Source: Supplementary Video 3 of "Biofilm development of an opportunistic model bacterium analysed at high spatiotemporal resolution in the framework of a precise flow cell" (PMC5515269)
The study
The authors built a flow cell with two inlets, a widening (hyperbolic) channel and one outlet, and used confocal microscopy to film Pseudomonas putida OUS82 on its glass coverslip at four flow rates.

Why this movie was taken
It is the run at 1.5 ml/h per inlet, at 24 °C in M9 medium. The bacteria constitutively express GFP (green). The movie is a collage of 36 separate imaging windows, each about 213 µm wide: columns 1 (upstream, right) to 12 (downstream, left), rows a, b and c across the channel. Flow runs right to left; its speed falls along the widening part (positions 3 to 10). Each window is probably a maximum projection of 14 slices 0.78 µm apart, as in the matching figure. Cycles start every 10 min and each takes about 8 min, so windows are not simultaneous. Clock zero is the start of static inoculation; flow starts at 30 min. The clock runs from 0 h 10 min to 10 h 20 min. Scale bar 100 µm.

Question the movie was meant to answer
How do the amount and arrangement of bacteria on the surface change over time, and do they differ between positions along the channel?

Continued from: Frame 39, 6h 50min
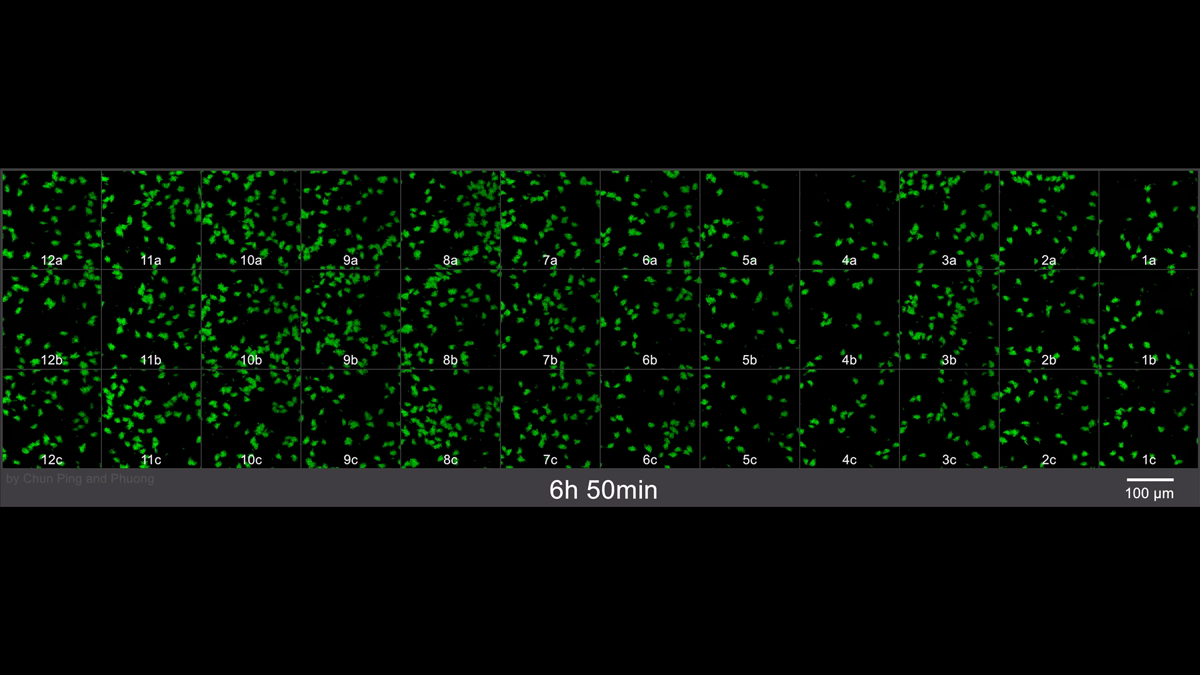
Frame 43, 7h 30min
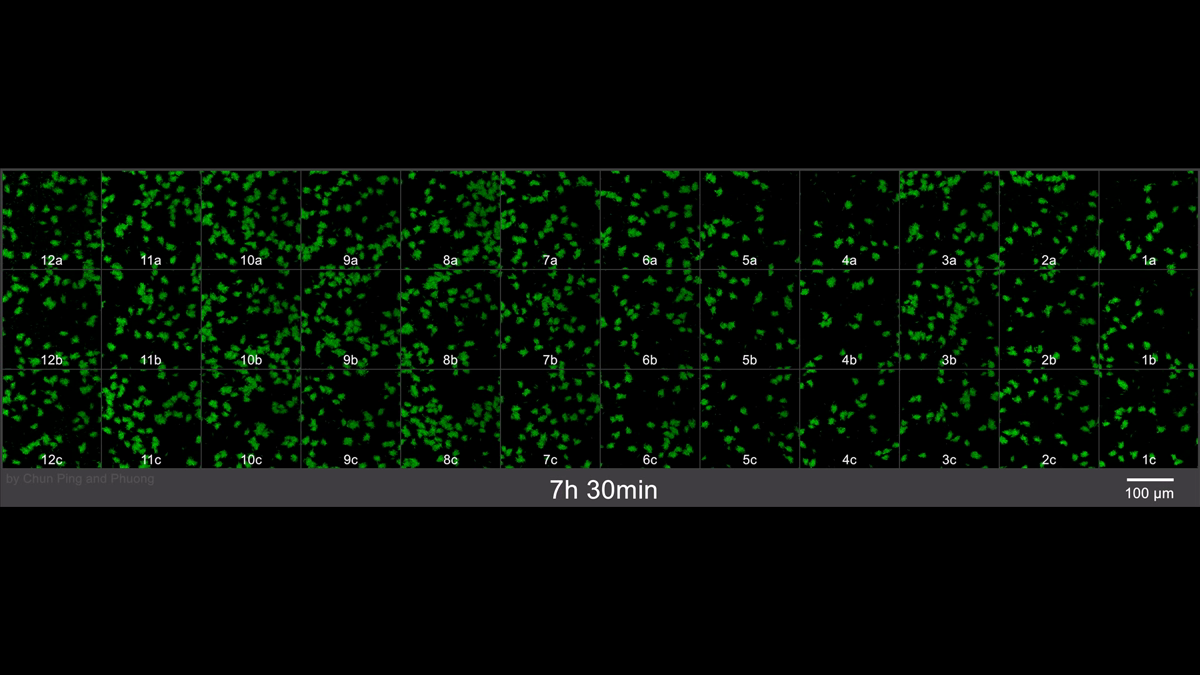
The microcolonies spread sideways at their founding sites, and in crowded places neighbours merge into larger patches. In 8c, groups in the dense downstream half broaden gradually until several touch by 7 h 30 min, and the looser cluster near its upstream edge fills in. Isolated groups in 7b and 7c also widen without shifting, so retained daughters still explain the growth.

GFP becomes dimmer from about 7 h even as the colonies expand, which makes brightening alone an unlikely cause of the larger outlines. By 7 h 10 min every column has lost about a tenth of its brightness, and then most hold level. Because sparse column 4 dims almost as much as crowded ones, oxygen shortage confined to crowded colonies is unlikely. A shared change in focus or detection is likeliest; bleaching or dilution of GFP by growth could contribute.

Most gaps stay nearly bare, including the top of 8c, but by 7 h 30 min fine specks, possibly single cells, begin to dot 12a and 12b. Founding density, rather than a visible effect of flow, still sets which colonies merge first.

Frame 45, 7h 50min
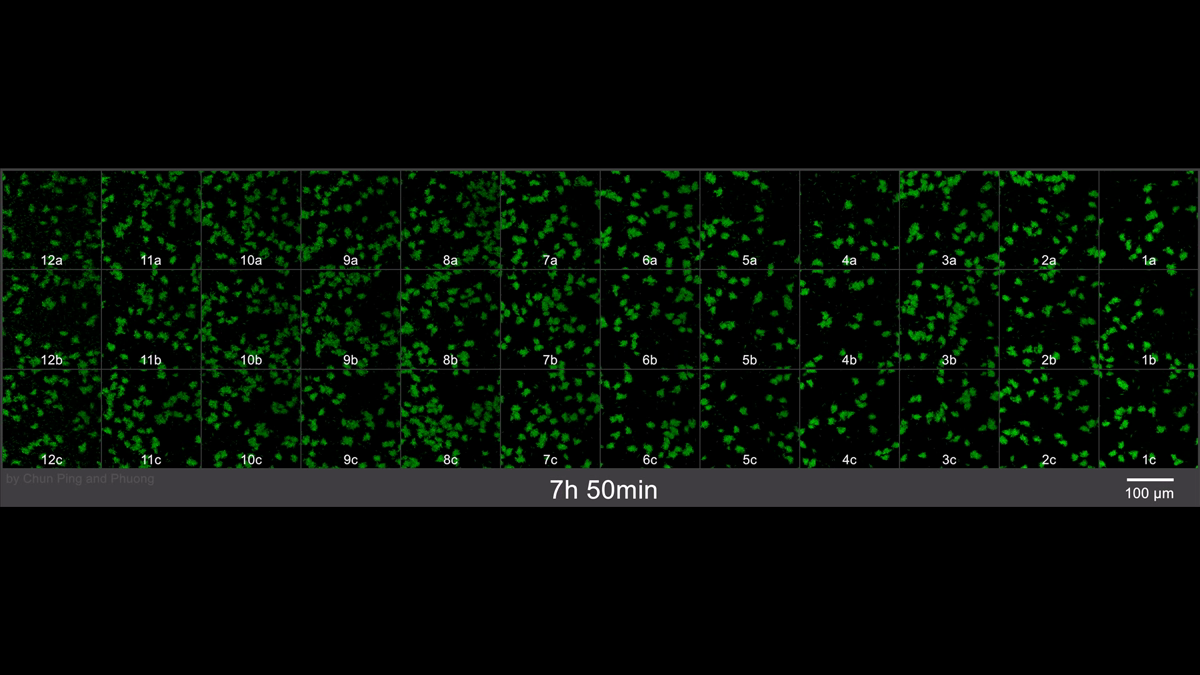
Some bacteria are probably beginning to leave their microcolonies at the downstream end, the first clear break from steady growth in place. By 7 h 40 min, fine specks crowd the gaps in column 12. By 7 h 50 min they thicken there, and colonies in columns 12 to 8, in 8 most clearly in row a, look dimmer, more ragged and granular, with specks nearby. Centres in 10a and 10b stay put, so colonies are loosening rather than detaching whole. Most specks keep the same spot from one cycle to the next, so many are cells resting on the glass rather than passing swimmers. Upstream colonies remain compact and bright.

This fits active dispersal. In other work, starvation lowers cyclic-di-GMP in P. putida, letting the protease LapG cut LapA loose (PMC5741744). Downstream cells probably meet medium depleted of oxygen or nutrients by upstream neighbours and by their own crowding, though none of this is measured. Low oxygen could also dim GFP, and defocus could contribute, but not readily produce the specks.

Unlike the earlier dimming, which all columns shared, this one depends on position, so a common change in focus or detection cannot explain it.

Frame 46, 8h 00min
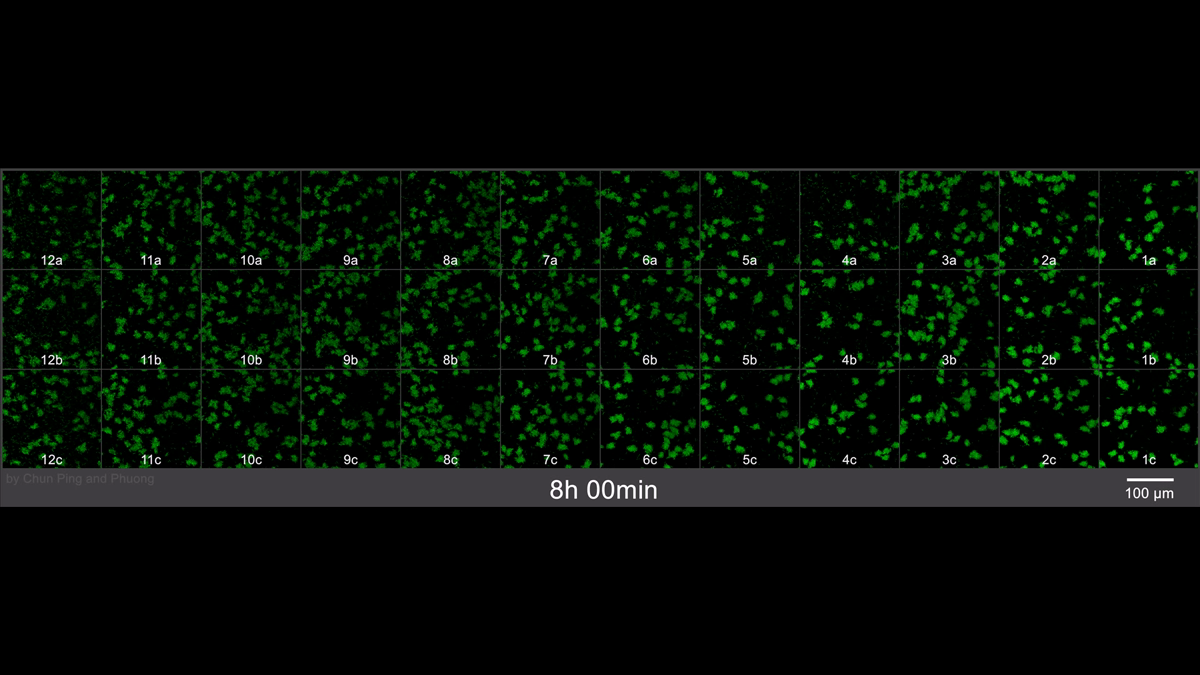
The loosening is spreading upstream, against the flow: by 8 h the colonies throughout column 8 are frayed, and those in column 7 are following. In 8b and 8c nearly every colony keeps its site but turns dimmer and more frayed within 10 min, and fine specks, probably single cells or pairs, surround it. Row a is ahead of the other rows: 6a, 5a and 3a have begun to dim and roughen, while row c beside them changes little and most colonies in columns 1 and 2 stay compact and bright.

Drifting cells or a shed signal would be carried downstream, so neither readily explains this direction. Shear also fits poorly, since loosening began where flow is slow. A depletion front fits better: as upstream biomass grows, cells use up oxygen or a nutrient sooner along the channel, so starvation, and probably LapA release, reaches colonies ever nearer the inlet. The lead of row a suggests that supply also differs across the channel. Oxygen shortage could also dim GFP directly. Windows are imaged minutes apart, which blurs the timing but not the order over successive cycles.

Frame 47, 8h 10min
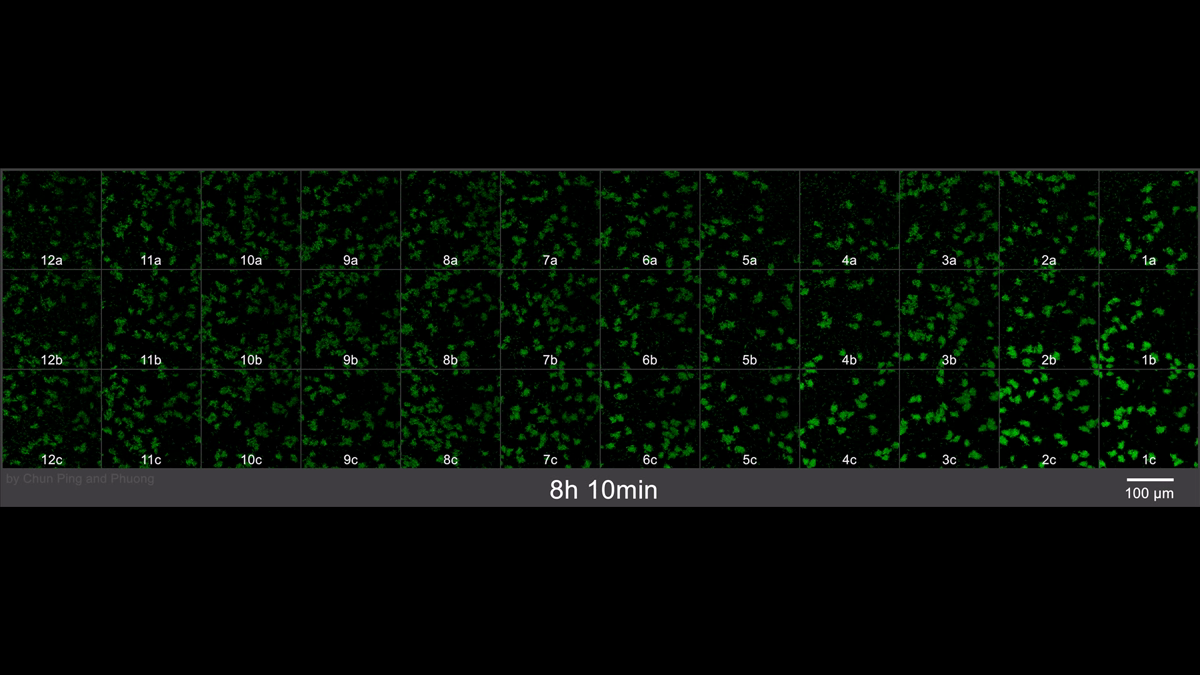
The loosening now reaches the inlet end along row a, and it advances unevenly across the channel. In 3a, 2a and 1a the colonies dim and fray within 10 min: the ring of groups in 2a breaks into ragged fragments, the large cluster at the downstream edge of 3b opens holes, and fine specks, probably released cells, fill the gaps. Sites stay put, so colonies shed members rather than detaching whole. Columns 1 and 2 dim only slightly in row b and stay compact and bright in row c.

The contrast grades across 3b and 2b, so it is not just the different imaging times of windows; a tilted focal plane could contribute. The two inlet streams should mix slowly in laminar flow, so one side may receive less oxygen or nutrient.

My depletion front needs qualifying: cells near the inlet, and in sparse 4a, have few upstream competitors, and the jump is fast. A channel-wide fall in supply, felt first downstream, may be acting too, with starvation probably triggering LapA release.

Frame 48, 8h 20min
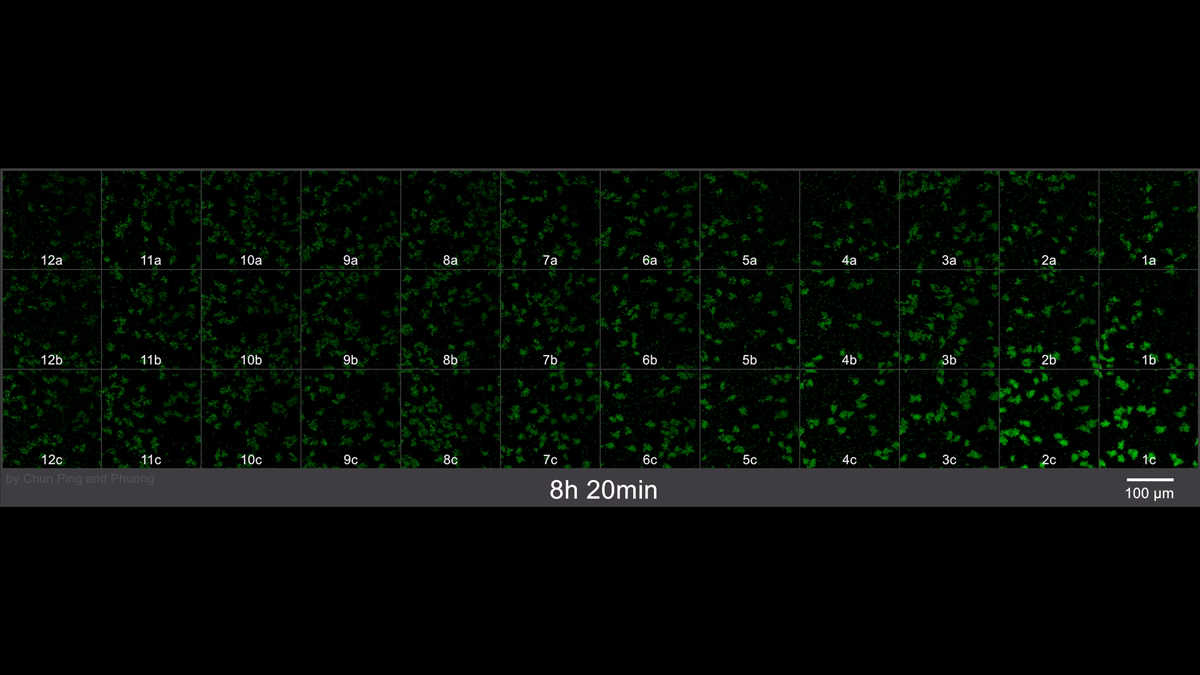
The loosening, already under way in 1a, now moves across the channel at the inlet end, from row a through row b towards row c. In 1b and 2b, the colonies keep their sites but become dimmer and more ragged within 10 min. The arc of groups in 1b thins and breaks up, and a colony beside the 1b label opens a hollow. Most colonies in 2c and 1c stay compact, though their edges roughen slightly and specks appear between them.

Fine specks already dotted 1b and 2b at 8 h 10 min, while colonies there were still fuller. Some may be cells arriving from looser neighbours, or the first local leavers. Across the field more than half of the specks seen at 8 h 10 min sit at the same spots now, so many leavers settle on bare glass, at least briefly, rather than departing at once.

Column 1 has no imaged neighbours upstream, so competition within the field cannot alone explain its response. A falling supply at the inlets, reaching one side first, fits better, with starvation probably lowering cyclic-di-GMP and freeing LapA. Drifting focus across a tilted surface could add to the dimming, but explains the specks poorly.

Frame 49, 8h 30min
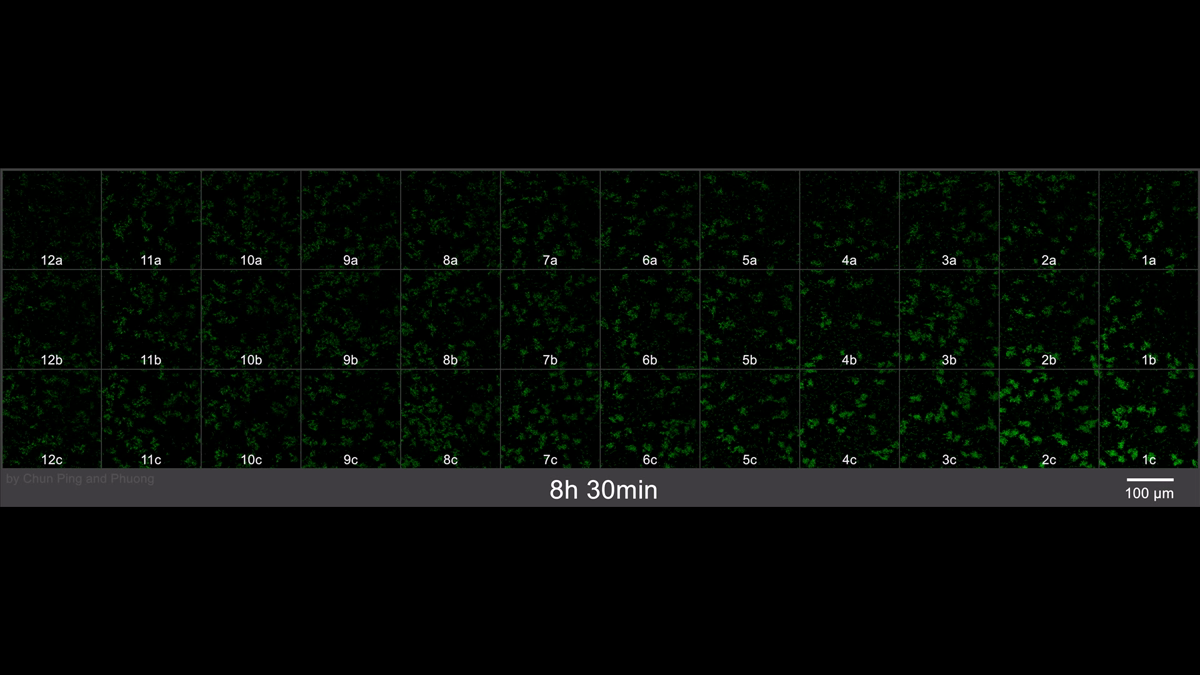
The loosening has now entered row c of columns 1 and 2, the last compact refuge, so the response reaches nearly every imaged colony. In 1c, the arc of groups across the middle and the colony near its top keep their sites but become dimmer, notched and granular within 10 min, and more fine specks, probably released cells, lie between them. Colonies in 2c fray too, though many remain fuller than those in 1b and 2b, which loosened earlier and are now thin and open.

Members are lost or spread apart within minutes after hours of slow growth, which suggests a switch in adhesion rather than growth merely stopping. In other work, P. putida biofilms disperse rapidly under nutrient stress, as LapG cuts LapA and loosens both cell-surface and cell-cell contacts (PMC5741744). The same probably happens here, with row c supplied longest, though supply is not measured. Dimming alone could reflect low oxygen or focus, but would not readily add specks.

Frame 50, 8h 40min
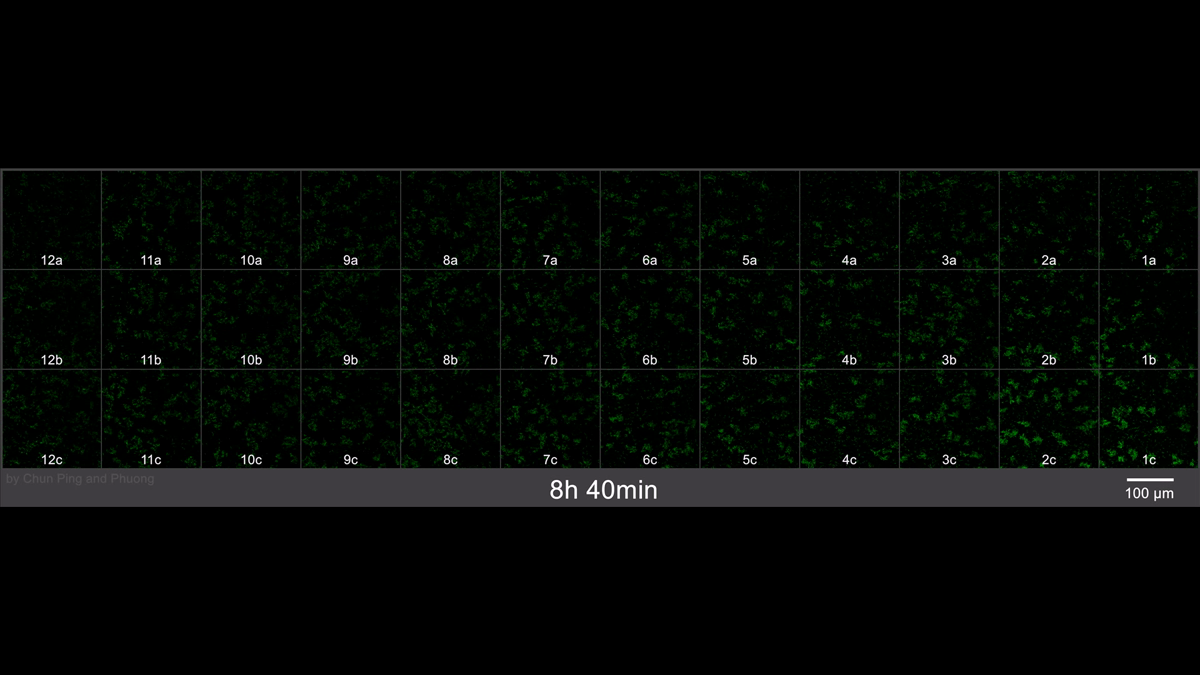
The last compact colonies are now giving up their members too, so column 2 of row c follows the course its neighbours in row b took shortly before. In 2c nearly every colony keeps its site from 8 h 30 min to 8 h 40 min but turns from a filled patch into a lacy, notched one. In 3c the large colony near the top opens into thin strands. Cells are probably leaving from within the colonies as well as from their edges, while some siblings stay attached, so LapA release, if that is the cause, is incomplete or staggered from cell to cell.

Fine specks in the gaps are now somewhat fewer than at 8 h 30 min, even though colonies are still thinning. About half of them keep their spots over these 10 min and the rest are replaced or lost. Many leavers therefore seem to rest on bare glass for a while before they swim off or are carried away, rather than founding new colonies, though dim ones may go undetected.

Already loosened downstream colonies also dim further, so low oxygen or focus may contribute, and brightness cannot measure how many cells left.

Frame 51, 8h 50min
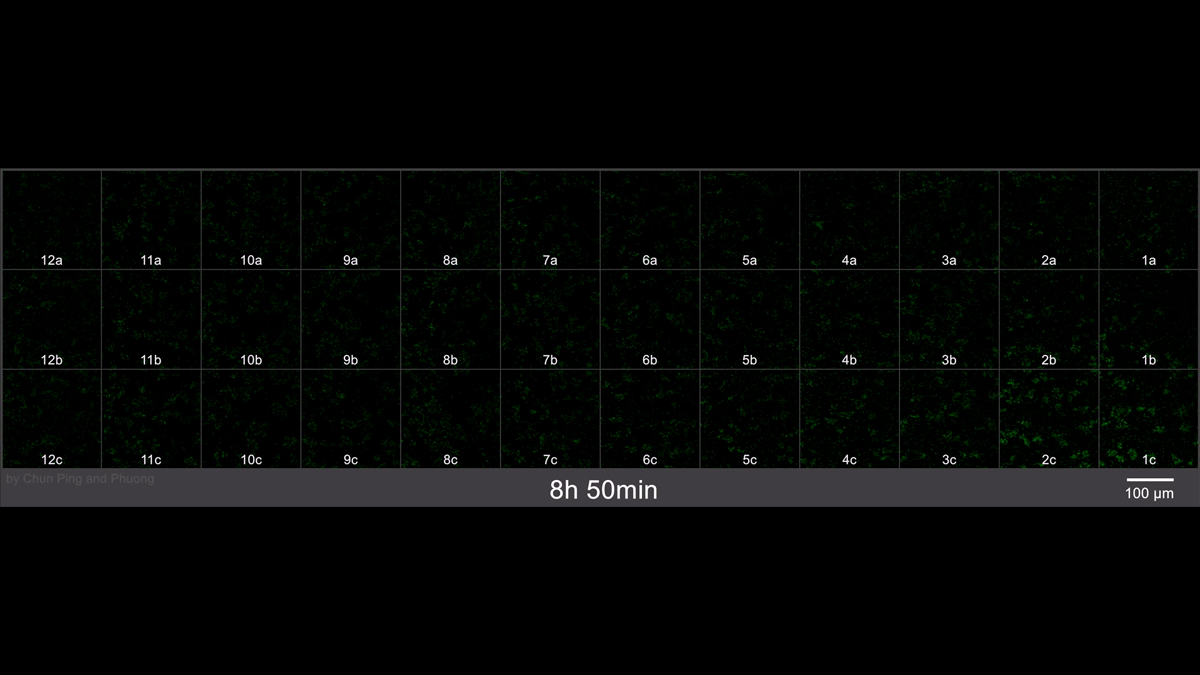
The bacteria keep leaving, and the colonies thin further, but most are not yet stripped. In 2b and the adjoining part of 3b, by 8 h 50 min lacy patches have become dim, broken fragments, although loose clusters of cells still mark many of the old sites, most clearly in the half of 2b next to row c. Colonies in 2c thin and fragment at their sites, while several in 1c stay fuller. Row c near the inlet, the last to loosen, is therefore also the last to thin, as expected if each colony runs through a similar programme once its supply falls.

A few groups near the downstream edge of 2c hold together while others in the same window fade, so a shared focus or detection change cannot explain everything. Those holdouts probably retain more LapA or matrix.

Specks in the gaps become fewer as well, so released cells probably leave with the flow or by swimming after a short stay. However, the signal drops across the whole field in this single step, and low oxygen or focus could hide many cells still attached, so the loss is uncertain.

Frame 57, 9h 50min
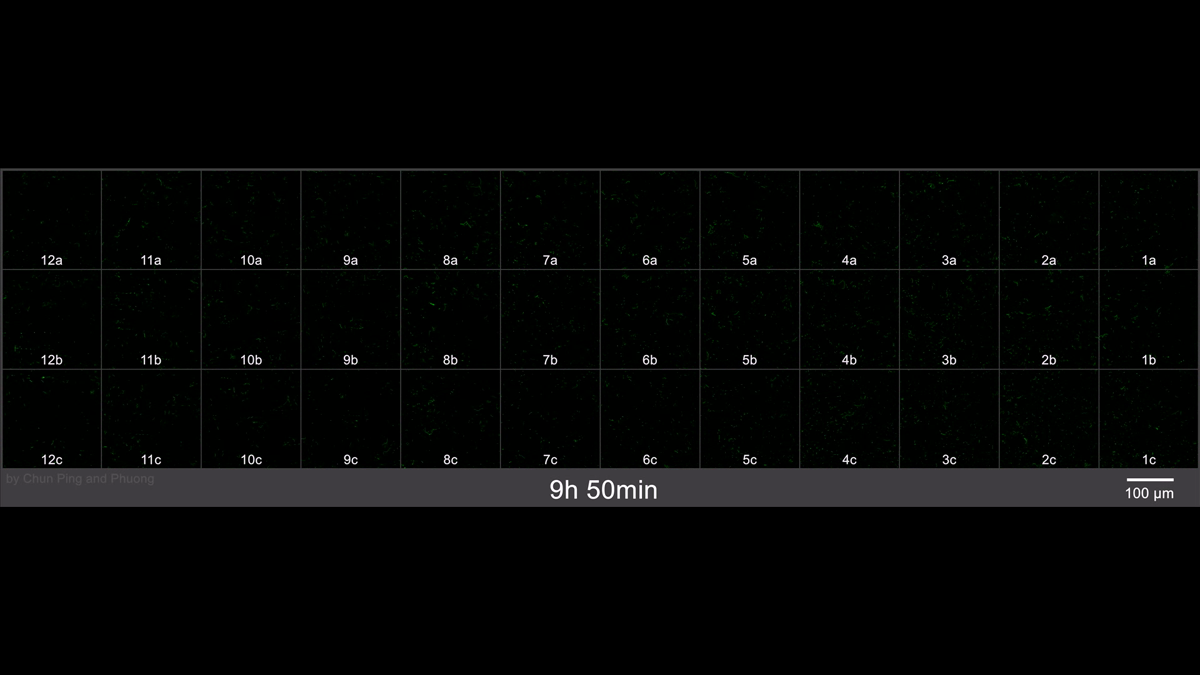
The biofilm is largely dismantled over this hour, leaving scattered single cells or small remnants where microcolonies stood. In 2c and 1c, the clusters still recognisable at 8 h 50 min thin gradually, losing most of their form by about 9 h 30 min, and only sparse short objects remain by 9 h 50 min. Loosening took minutes, but clearing takes much longer, as expected if cells release LapA at different times.

At 9 h the signal rebounds in columns 1 to 7 before falling again, so part of the drop at 8 h 50 min was focus or detection. In that same frame a curved band of fine specks crosses 1b from its upstream edge, absent 10 min before and after: probably loose cells swimming or swept through from upstream.

A thin group at the 1b–2b border and a few rods in 2b hold their places throughout, so some cells probably keep their adhesin. Specks do not replace the lost colonies, so most leavers probably swim or wash away. Columns 9 to 11, once among the most crowded, now show fewer detectable bacteria than column 4: clearing has gone furthest where it began, reversing the founding pattern, though dim GFP may hide residual cells.

